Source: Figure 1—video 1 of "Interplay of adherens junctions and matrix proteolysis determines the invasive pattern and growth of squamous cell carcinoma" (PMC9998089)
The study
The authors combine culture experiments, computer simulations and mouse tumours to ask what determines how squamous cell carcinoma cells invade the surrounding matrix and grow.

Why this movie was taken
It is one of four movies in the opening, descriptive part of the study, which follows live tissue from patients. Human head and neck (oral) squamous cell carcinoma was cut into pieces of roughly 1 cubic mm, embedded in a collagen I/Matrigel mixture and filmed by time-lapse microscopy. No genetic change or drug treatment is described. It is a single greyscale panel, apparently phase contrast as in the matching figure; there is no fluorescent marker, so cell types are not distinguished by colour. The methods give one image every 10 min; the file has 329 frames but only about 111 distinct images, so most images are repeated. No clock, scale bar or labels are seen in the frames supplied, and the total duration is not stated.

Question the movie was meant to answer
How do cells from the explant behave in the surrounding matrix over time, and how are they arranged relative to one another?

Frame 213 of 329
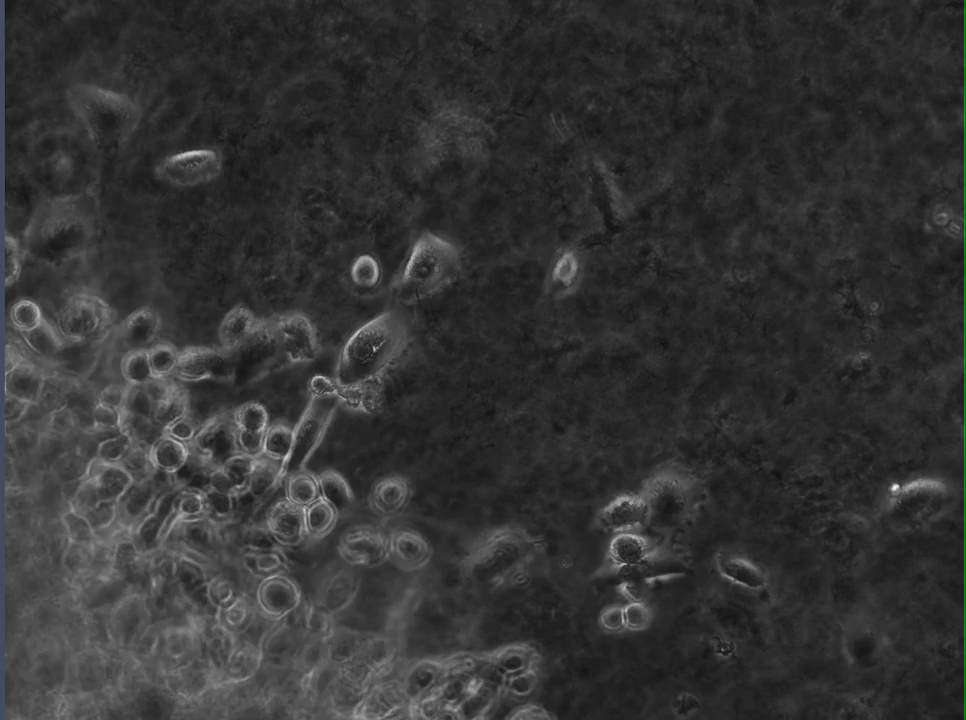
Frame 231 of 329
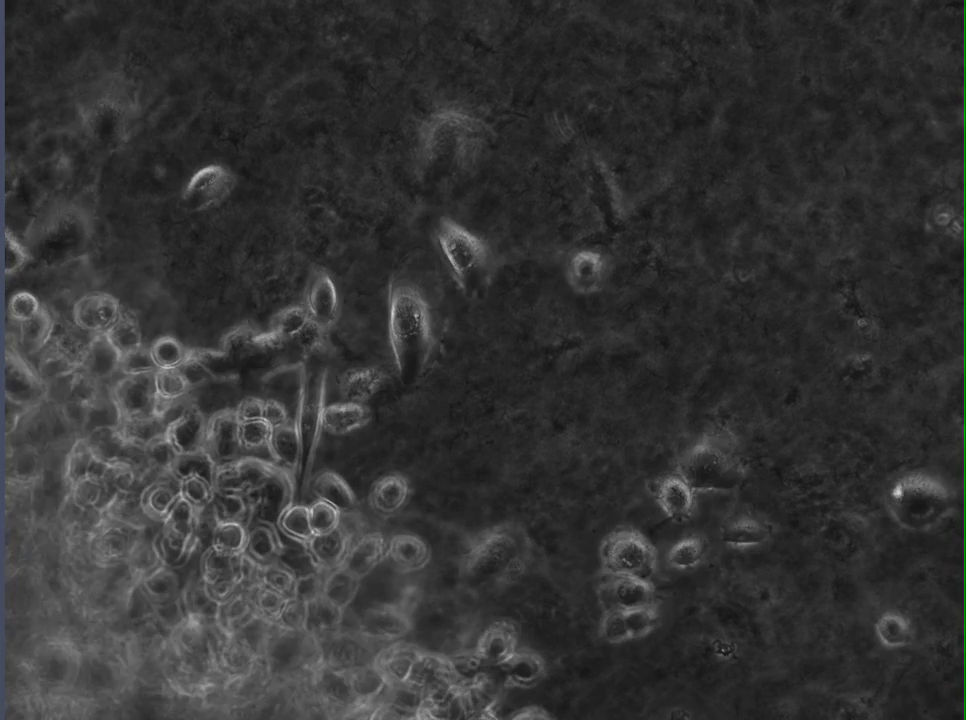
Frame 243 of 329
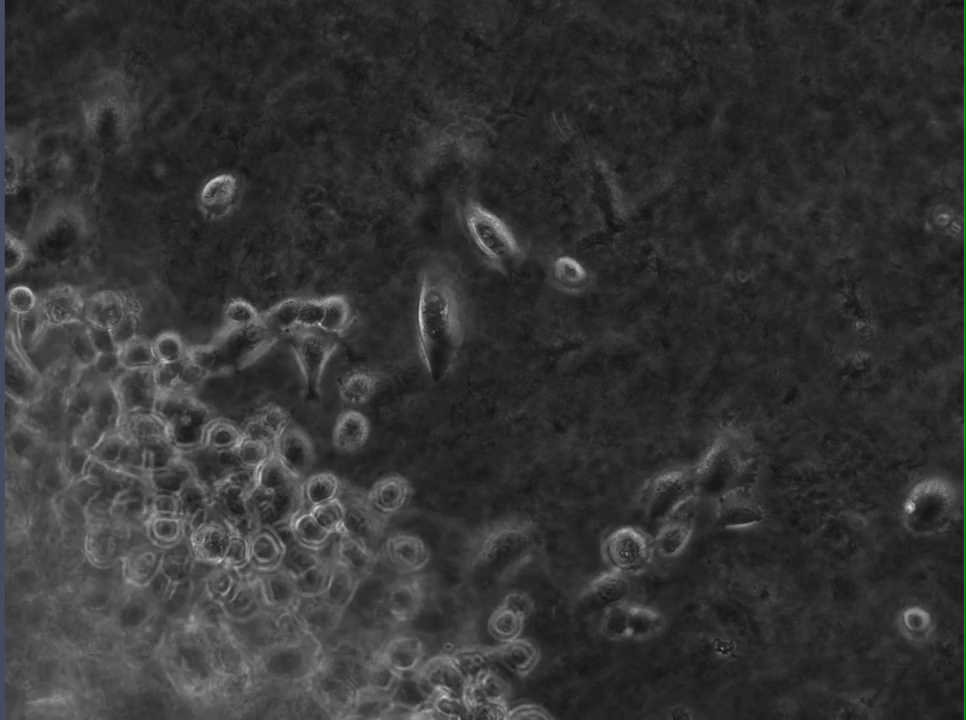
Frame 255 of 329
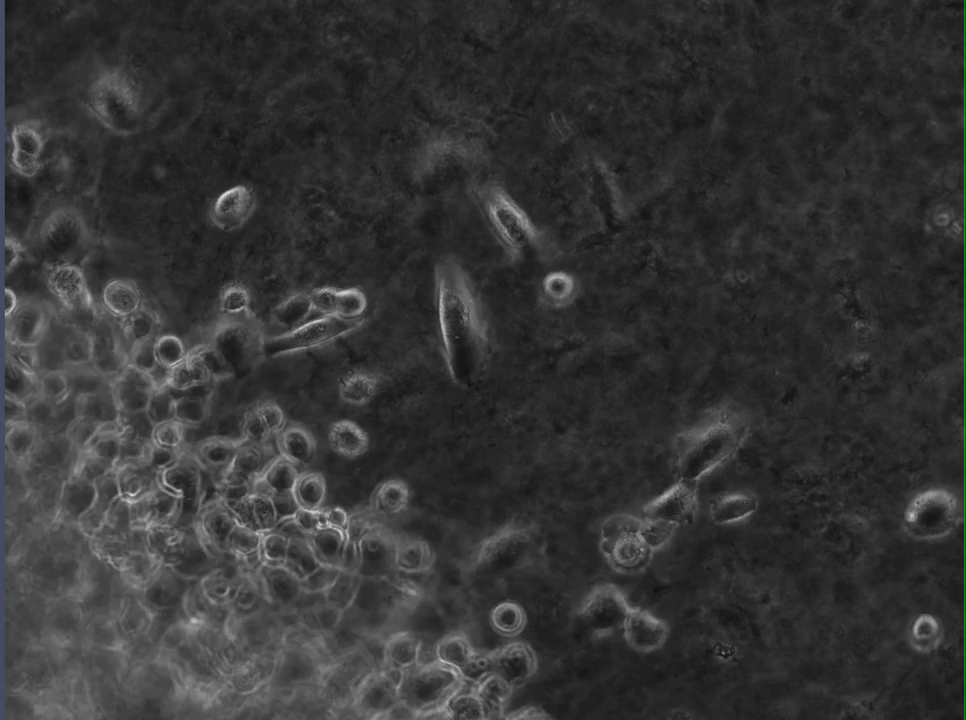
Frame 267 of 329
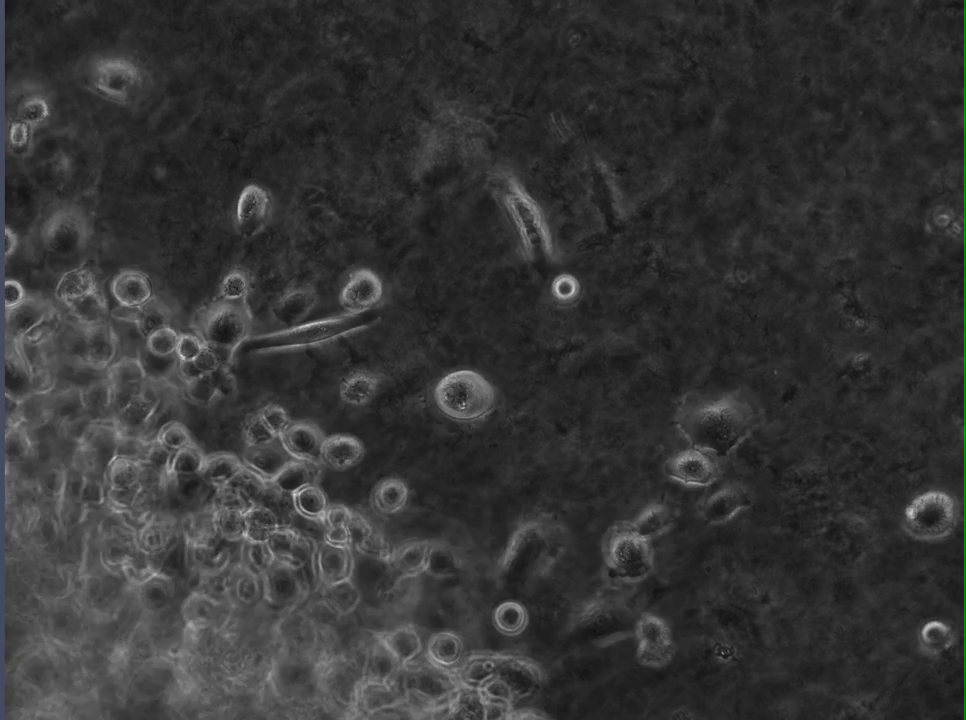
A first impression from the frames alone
One carcinoma-like cell makes a round trip from explant to gel file and back. Seen in the frames and followed in the notes: an elongated cell leaves the margin beside the bud (205-213), spans to the file (231) and releases its bud-side tail (243). It repolarises along the beadlike row and links back to the broad cell (255-267), recoils outward (279), then turns back (289-291). It stretches along the explant (303-317) and rounds up against the bud (324). That is about 40 distinct images, roughly 6-7 h at the stated 10 min interval. Inference: escape here can be reversible, with one cell repeatedly carrying contact between clusters, so a snapshot of a bridge or strand may show exchange rather than one-way invasion. The system could sit near a balance between cell-cell and cell-matrix adhesion, or these cells could simply be non-persistent explorers. The notes describe the legs separately and do not treat them as one trajectory.

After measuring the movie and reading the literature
A tumour-edge cell leaves its neighbour and returns
In a live piece of human mouth tumour, one stretched cell let go of a neighbour at the tissue edge, crossed a short gap to a nearby row of cells, and came back within hours to touch the same neighbour, although it was the only clear case and chance could explain it.

What this movie cannot show comes first: whether the return is driven by adhesion, whether it beats chance, and whether the cell is carcinoma. There is one clean event, one focal plane and no marker.

The movie follows the edge of a human oral carcinoma explant shedding loosely attached cells into collagen/Matrigel. The first reader proposed that one cell leaves the edge, visits a nearby row of cells and comes back. Inspecting every distinct image, I find the loop is there.

The cell slides out of a rounded bud, flank to flank with a bud cell, and stretches towards an upper row. Its bud-side tail thins and frees by about frame 243. It turns under the row, stretches sideways between a broad cell and the row's tip, then drops the broad cell while a thin thread holds it to the tip until 288. It rounds beside the broad-cell cluster, stretches down, releases its upper tail at 318 and rounds against the bud. The weakest link is 288-291, a 39 px step with rounding; one cell vanishes and one appears just ahead, so a swap is unlikely.

The bud cell it ends against is one it touched on leaving. Forward and backward tracking agreed in 50 of 50 runs, although the same tracker failed to close on several cells in dense tissue. Centres were 18-31 px apart at departure, 123 px at most, and 28-31 px at the end. The traveller moved 87 px of the closing distance, the neighbour 34 px. Tail release to renewed contact takes about 3.5 h, within a 7 h track.

The interpretation needs narrowing. The row is joined to the explant at first, and the excursion is about four cell widths. This is hopping between protrusions of one loose margin, not escape and return. Of four cells or pairs I examined, one returned cleanly, two did not return, and one was unclear. The other three movies gave none; in video 2 a separated tip stays separate. Re-meeting a nearby outermost cell may be chance.

The paper reports retrograde movement in larger structures and plots other cells doubling back. It does not plot this cell or mention rejoining. A study of strand rupture leaves reattachment out. This is a modest new instance of known reversible single/collective behaviour.

Deciding test: sparse nuclear labelling with an epithelial marker in 3D, counting how many departing cells rejoin and whether they choose former neighbours more often than a random walk predicts, with and without adhesion blocking.

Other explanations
1. Chance re-contact by a non-persistent explorer: about 40-50%, not excluded. The excursion is only about four cell widths, the neighbour remained an outermost bud cell, and two other examined units did not return.
2. Identity swap at 288-291: about 5-7%. For: 39 px step and rounding in one interval. Against: one lost cell matches one gained cell ahead of the spindle's leading end, with no donor seen.
3. Bud growth alone: under 5%. The neighbour moved 34 px, the traveller 87 px; growth contributed about 30%.
4. Stromal or fibroblast-like cell: about 30%. For: spindle shape up to about 100 px, long tails. Against: rounds to the size and look of bud cells. No marker.
5. Overlap in depth at any one contact: about 20%. At the end the two cells are both sharp and abut, which argues against it there.
6. Drift or repeated frames: excluded.

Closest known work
PMC9998089 (source, passages opened): nearest known result. Same movie and retrograde movement; its text puts this in larger structures, while its figure plots single cells doubling back. Not there: a cell releasing and re-contacting its neighbour.
PMC12410839 (passage opened): nearest outside paper. Cells dissociate from invading strands, mostly singly (abstract). Differs: simulations stop at the first dissociation and reattachment is explicitly not considered.
PMC8074759 (abstract opening only): protrusions bring floating lung cancer cells together. Differs: no matrix, no departure and return.
PMC7295764 (abstract opening only): spheroid invasion in collagen depends on cell-cell and cell-matrix force balance. Differs: no single-cell loop in what was read.
What is left as new: one followed example of departure and re-contact with the same neighbour in a patient explant. Eight searches found no such example, but reversible single/collective movement is established knowledge.

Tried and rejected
Swap at 243-255: rejected on consecutive images. Drift: 2.4 px or less. Bud growth alone: rejected. Wrong-neighbour error: tested in both directions at 10 settings, consistent each time, although the same tracker failed closure on several dense-tissue cells. A second clean loop: oval cell examined, continuity fails. Return in video 2: not seen. Micrometre scale: Figure 1c's 100 um bar maps to about 70 movie px, making rounded cells about 44 um with halo, implausibly large, so pixels and cell widths are used. Not done: full census of emigrants, random-walk null, automatic tracking of the traveller.

